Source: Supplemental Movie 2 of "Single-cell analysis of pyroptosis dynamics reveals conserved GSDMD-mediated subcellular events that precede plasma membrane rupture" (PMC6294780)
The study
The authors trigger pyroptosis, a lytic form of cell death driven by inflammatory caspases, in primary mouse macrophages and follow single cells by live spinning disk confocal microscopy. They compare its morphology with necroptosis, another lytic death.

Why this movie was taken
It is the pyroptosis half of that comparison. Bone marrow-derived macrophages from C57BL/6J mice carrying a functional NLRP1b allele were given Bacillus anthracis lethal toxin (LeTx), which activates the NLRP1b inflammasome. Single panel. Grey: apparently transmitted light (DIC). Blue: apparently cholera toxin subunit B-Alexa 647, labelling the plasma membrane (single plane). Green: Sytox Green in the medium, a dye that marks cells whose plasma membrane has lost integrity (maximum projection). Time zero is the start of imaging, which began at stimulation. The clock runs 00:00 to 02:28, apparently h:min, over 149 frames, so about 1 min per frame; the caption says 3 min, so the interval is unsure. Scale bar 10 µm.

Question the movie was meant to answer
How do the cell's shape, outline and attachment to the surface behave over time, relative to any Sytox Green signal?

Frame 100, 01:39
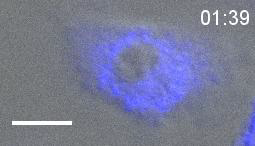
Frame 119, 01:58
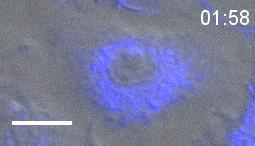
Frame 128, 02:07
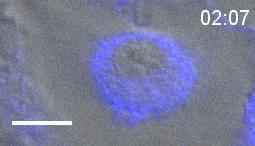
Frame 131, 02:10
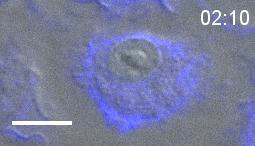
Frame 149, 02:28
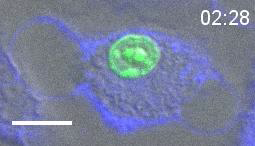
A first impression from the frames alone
Granular cytoplasm stays behind a wide opening in the cholera toxin B rim instead of flowing into the larger balloon. Seen: from about 02:21 the balloon faces a gap several micrometres wide in the body's cholera toxin B rim, with brightly labelled horns of membrane on either side. The granular cytoplasm ends there at a fairly sharp front and the balloon stays optically clear to 02:28. The granules are far smaller than the gap. Inference: if the gap is a true open neck, something other than plasma membrane holds the organelles back, such as a collapsed actin or intermediate filament cortex, ER sheets, or a cytoplasm that has gelled after calcium entry. The balloon would then be a filtrate of fluid. Alternatives: a GM1-poor membrane still spans the gap, or the balloon only overlaps the body at another height.

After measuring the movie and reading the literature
Dying macrophage's granules stay out of clear blebs
In one macrophage dying by pyroptosis, two clear blisters come to face wide gaps in the labelled cell outline in the imaged slice, yet the cell's granular contents stay behind for the few minutes recorded.

In one macrophage killed by lethal toxin, Sytox Green entry is visible from about 02:10 and two smooth, clear balloons appear. The first reader noted that the larger one faces a gap in the body's cholera toxin B (CTB) rim and that granules do not enter.

What decides the mechanism could not be tested: there is no z-stack, no second membrane marker, and no actin, vimentin, ER or cytosol reporter. An open neck, a fluid filtrate and a gel or mesh all remain inference.

The observation itself holds for 2 of 2 balloons on this cell. At the larger one, rim signal falls from 67-80 to 31-34 between frames 142 and 149, beside horns of about 105-138 and cytoplasm of 60. The weak stretch is 3-4 µm wide. DIC texture is 2-3 in the balloon and mostly 5-15 in the body, with a front about 3 µm wide. The flank balloon loses about 5 µm of body rim from frame 138, and granules stop there too.

Earlier frames change the meaning. The larger balloon came into view as a diffuse patch (133), then a closed ring 8 µm from the body (134), enlarged, touched the body at 141 and then lost its shared wall. The flank balloon also went from diffuse disc to closed ring to open wall. Spheres entering one confocal plane, with necks partly outside it, explain both. The larger balloon may instead come from the neighbour.

Some measurements cut the other way. The rim was already weak at the larger gap before contact; an islet persists; residual signal stays above the lumen; colour blocks are nearly as large as the gap. Fig. 1b shows the same interruption in a separate panel, but of the same cell. Retention could follow simply from weak outward flow in a permeable cell, yet the larger balloon's cross-section keeps growing from 5.7 to 6.4 µm, so that is not established.

None of five other movies opened (0 of 5) allows the gap test. One second cell in Movie 5 has a granule-poor balloon in projection; the treated cells in the CTB-labelled Movies 13 and 14 show none.

The paper reports blebs at rupture, prints this cell and cites organelle retention; passages read do not discuss bleb contents. The nearest paper opened, PMC10611922, already shows organelles kept in pyroptotic corpses. What is left is a local view of that in one cell. Interest is modest.

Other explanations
1. Larger balloon belongs to the left neighbour or a thin process, and overlap or tilt makes the gap: about 20-25% for that balloon. For: first seen 8 µm away by the neighbour's DIC edge. Against: Y-junctions; the flank balloon, which appears beside this body, ends the same way.
2. CTB-poor membrane spans at least part of a gap: about 25-30%, not exclusive of the main reading. For: progressive dimming, the islet, signal above lumen, colour blocks. Against: thin bleb walls are detected elsewhere as rings; no ring-like line crosses the flank opening.
3. Specific barrier (gelled cytoplasm, vimentin or actin mesh, ER): about 15%; no reporter, untested. The larger balloon's continued growth slightly favours something resisting flow, but growth may also be the sphere moving through the plane.
4. Fusion of a detached vesicle with the body: under 5%; resembles frames 140-144, but out-of-plane necks explain it.
5. Focus or codec artefact making the whole gap: under 10%; a similar interruption is in the separate rCTB panel of Fig. 1b, itself a compressed image of the same cell.

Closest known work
Nearest, PMC10611922 (opened, keyword passages): Hempel 2023, organelles stay in pyroptotic corpses while large soluble proteins leave. Same: organelles retained after permeabilisation. Left as new: only that, in one cell, granules stop at two gaps of 3-5 µm facing clear balloons, in one plane.
PMC6294780 (source, opened): blebs, this cell in Fig. 1b, and a cited organelle trap.
PMC8293990 (opened): pyroptotic astrocyte blebbing linked to osmotic pressure, cytoskeletal depolymerisation and vimentin tension; bleb contents not addressed in the passages returned.
PMC5752838 (opened): review of membrane changes in cell death; no match in passages returned.
PMC5682879 (abstract only): death and lysis separable in single macrophages. PMC4395349 (abstract only): blebs from membrane detaching from broken cortex under osmotic stress.

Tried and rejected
Frozen or spliced frames: rejected, steady differences. Body drift making the gap: rejected, shifts under 3 px. Gap unique to the larger balloon: rejected, the flank one has a wider gap. Balloon CTB-poor everywhere: rejected, a ring is detected. My earlier wording that swelling has ended: withdrawn, the larger balloon's cross-section still grows to 149. Repeat in five other movies: no usable neck. Calpain/vimentin literature in pyroptosis: the paper sought was not returned, so not used.

